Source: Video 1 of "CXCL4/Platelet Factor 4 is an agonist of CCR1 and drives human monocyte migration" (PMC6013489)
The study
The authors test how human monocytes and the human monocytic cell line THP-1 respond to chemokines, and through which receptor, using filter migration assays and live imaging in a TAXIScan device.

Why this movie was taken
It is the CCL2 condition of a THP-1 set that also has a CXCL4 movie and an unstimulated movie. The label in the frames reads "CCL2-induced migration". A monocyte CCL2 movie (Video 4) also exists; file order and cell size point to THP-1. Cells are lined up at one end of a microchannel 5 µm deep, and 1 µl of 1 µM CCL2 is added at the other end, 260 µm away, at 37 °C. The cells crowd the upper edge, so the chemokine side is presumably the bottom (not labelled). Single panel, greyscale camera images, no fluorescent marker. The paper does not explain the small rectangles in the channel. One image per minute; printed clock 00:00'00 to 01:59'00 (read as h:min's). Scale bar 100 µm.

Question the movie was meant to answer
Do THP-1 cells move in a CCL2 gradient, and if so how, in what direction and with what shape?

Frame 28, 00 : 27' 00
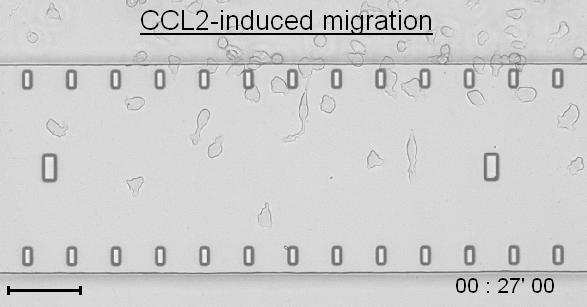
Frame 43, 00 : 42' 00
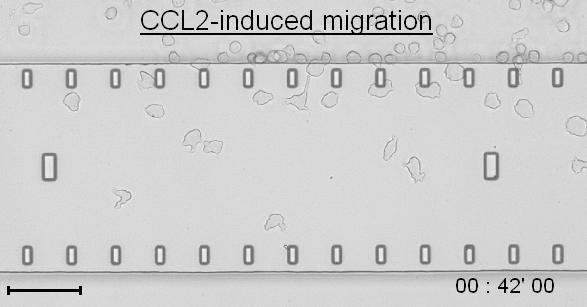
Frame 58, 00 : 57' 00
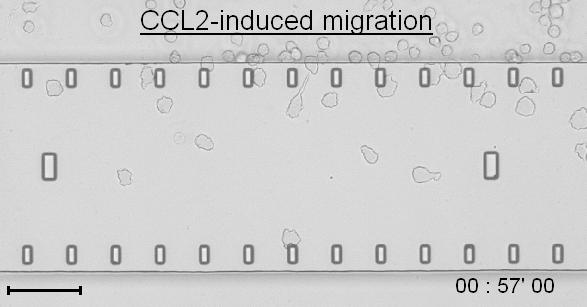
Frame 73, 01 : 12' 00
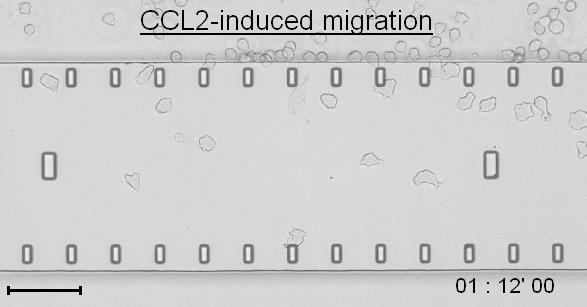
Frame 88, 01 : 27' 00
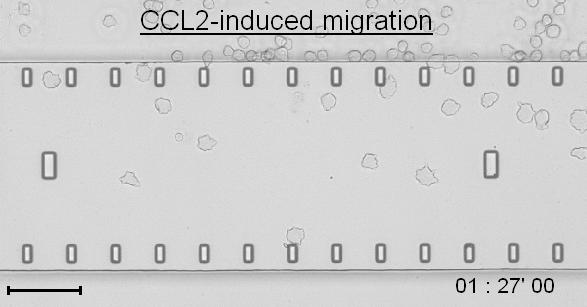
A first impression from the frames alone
One THP-1 cell makes a full round trip: down the channel, back to the entrance row, then parks there for an hour. Frames show this cell going from just inside the entrance to roughly 85 µm deep by about 23 min. From about 30 min it turns and crawls back, mostly over 30-40 min and 47-61 min, returning about 60-65 µm (read by eye). It stops between two entrance posts, nearly where it began, and stays there, still changing shape, until 119 min without crossing the edge. The notes record retreats only as short separate events. Linked together, they make a sustained reversal at a speed similar to early forward migration. This is more than lost guidance: a random walker could do it, but so could a cell reading an inverted or locally different cue, such as attractant released by the crowd in the loading area or chemokine that has built up there. The reversal begins as population progress stalls.

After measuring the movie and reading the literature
One cell's round trip, also seen without chemokine
In the CCL2 movie one cell of 15 followed crawls well into the channel, turns round and returns to the entrance; a few cells also go back when no chemokine is added, so the trip by itself does not show a reversed or repelling signal, though its cause was not tested.

The cause of this round trip cannot be settled here: no gradient tracer, low-crowd loading or flow measurement exists, and the random-walk test did not clearly clear chance.

The trip itself is real. The leftmost cell is followed without a break for 120 frames, with no neighbour close enough for a swap. After drift correction it goes from 33 to 87 µm below the entrance by frame 29, then returns 66 µm in two runs, reaching 20 µm at frame 65, and stays within a few micrometres while changing shape. It returns at about 3 µm/min, slower than its first outward run at 4.6. It is 1 of 15 cells in the test window here and 0 of 12 in CXCL4.

The other cells in the CCL2 movie do not go back as a group. Over frames 30-66, 7 of 15 are net forward and 8 net backward, mean -2.6 µm, p = 0.98. What they share is loss of forward drift, from about 2 µm/min to near zero. I therefore favour undirected crawling after guidance fades, at about 65%.

Several measurements go against that. A fitted persistent walk gives a retreat this large a 7% chance in any of 11 cells, and a block bootstrap 1%. Five deep cells make backward runs of 12-31 µm. In CXCL4 forward bias is kept in the same window (8 of 12 forward, p = 0.026). In the unstimulated movie all 4 cells past the entrance row go back and speed rises as they do, which could mean a pull toward the loading side. Four cells near an exit are too few to tell, and in pooled Fig. 3C only 5 of 13 unstimulated cells end clearly that way while at least 7 do not.

The controls do show that going back needs no CCL2: retreats of 31-52 µm occur without stimulus. CXCL4 returns (3 of 18 track fragments) are shallower and at most 26 µm. None matches this cell's 66 µm.

The source paper does not discuss returns in the passages read, but Fig. 3A has a track ending near (-7, +9) µm after rising to (-10, +15); this cell, uncorrected, gives (-8, +12) and (-8, +18). It is probably among the plotted cells, by inference.

Nearest opened papers: dendritic cells lose direction when a gradient flattens or is removed (PMC9395945), and monocytes take up CCL2 and reverse when the source moves (PMC3355119). What remains new is one spontaneous return by one THP-1 cell, of modest interest.

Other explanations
1. A chemokine-independent pull to the loading side: crowd-released attractant or leaving the 5 µm gap (about 25%). For: 4 of 4 unstimulated cells past the entrance row go back, with protrusions leading, and none is left by about frame 60. Against: 4 of 4 is a small count (sign test two-sided p = 0.125, arithmetic); they start within 70 µm of the exit; track 7 is last seen at the right image border; in Fig. 3C only 5 of 13 unstimulated cells end clearly toward the loading side and at least 7 end below their start. CXCL4 cells move forward in the same window.
2. Inverted or locally built-up CCL2, or repulsion at high CCL2 (about 7%). For: five deep cells (3, 5, 6, 10, 12) make backward runs of 12-31 µm starting f26-46. Against: of the seven tracks that reach beyond 100 µm (3, 4, 5, 6, 10, 11, 12) three are net forward over f30-66 (+33, +21, +10) and none returns to the entrance; returns occur without CCL2. Not excluded: no tracer.
3. Backflow (about 3%). Against: neighbours move in different directions in the same frames and the cell is protrusive. Flow itself was not measured.
4. Swap or drift (under 1%): one unbroken track; drift is 6 µm against 66 µm.

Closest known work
Nearest opened: PMC9395945 (passages). Dendritic cells lose directional persistence in shallow or plateau CCL19, stop on gradient removal and turn when it is switched. Same: direction depends on a maintained gradient. Differs: cell type, chemokine, imposed gradient changes.
PMC3355119 (passages): monocytes take up CCL2 through CCR2 and reverse polarity when the source is moved behind them. Same: ligand, ability to reverse. Differs: reversal imposed by pipette.
Abstract openings only, not opened: PMC3897492 (neutrophils oscillate between opposing gradients), PMC5789854 (neutrophil patterns in mazes), PMC11068741 (THP-1 amoeboid migration in confining channels).
Left as new: only that one THP-1 cell makes a spontaneous 66 µm return in a CCL2 TAXIScan channel, which the source probably plots. Six searches found no report of it; they cover only titles and abstracts in the open collection.

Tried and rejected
First segmentation fused posts and cells and was discarded; posts were masked in the second. Entrance-row tracks 20, 21, 22, 24 and 25 and fragments 9 and 17 were left out of the displacement test; track 18 (depth 41-46 µm, then 8) was kept and is a 36 µm retreat. In the unstimulated movie tracks 4, 5 and 8 (static or edge objects, debris) were not used; tracks 1 and 3 were already at the edge. Unstimulated tracks 0 and 2 touch at about f36 and could be exchanged, but both cells go back. A population-wide CCL2 retreat was tested and not found (p = 0.98). My first report said 6 of 15 cells were net forward; the output shows 7. It also said deep cells do not retreat together; that was too strong, since five make short backward runs.

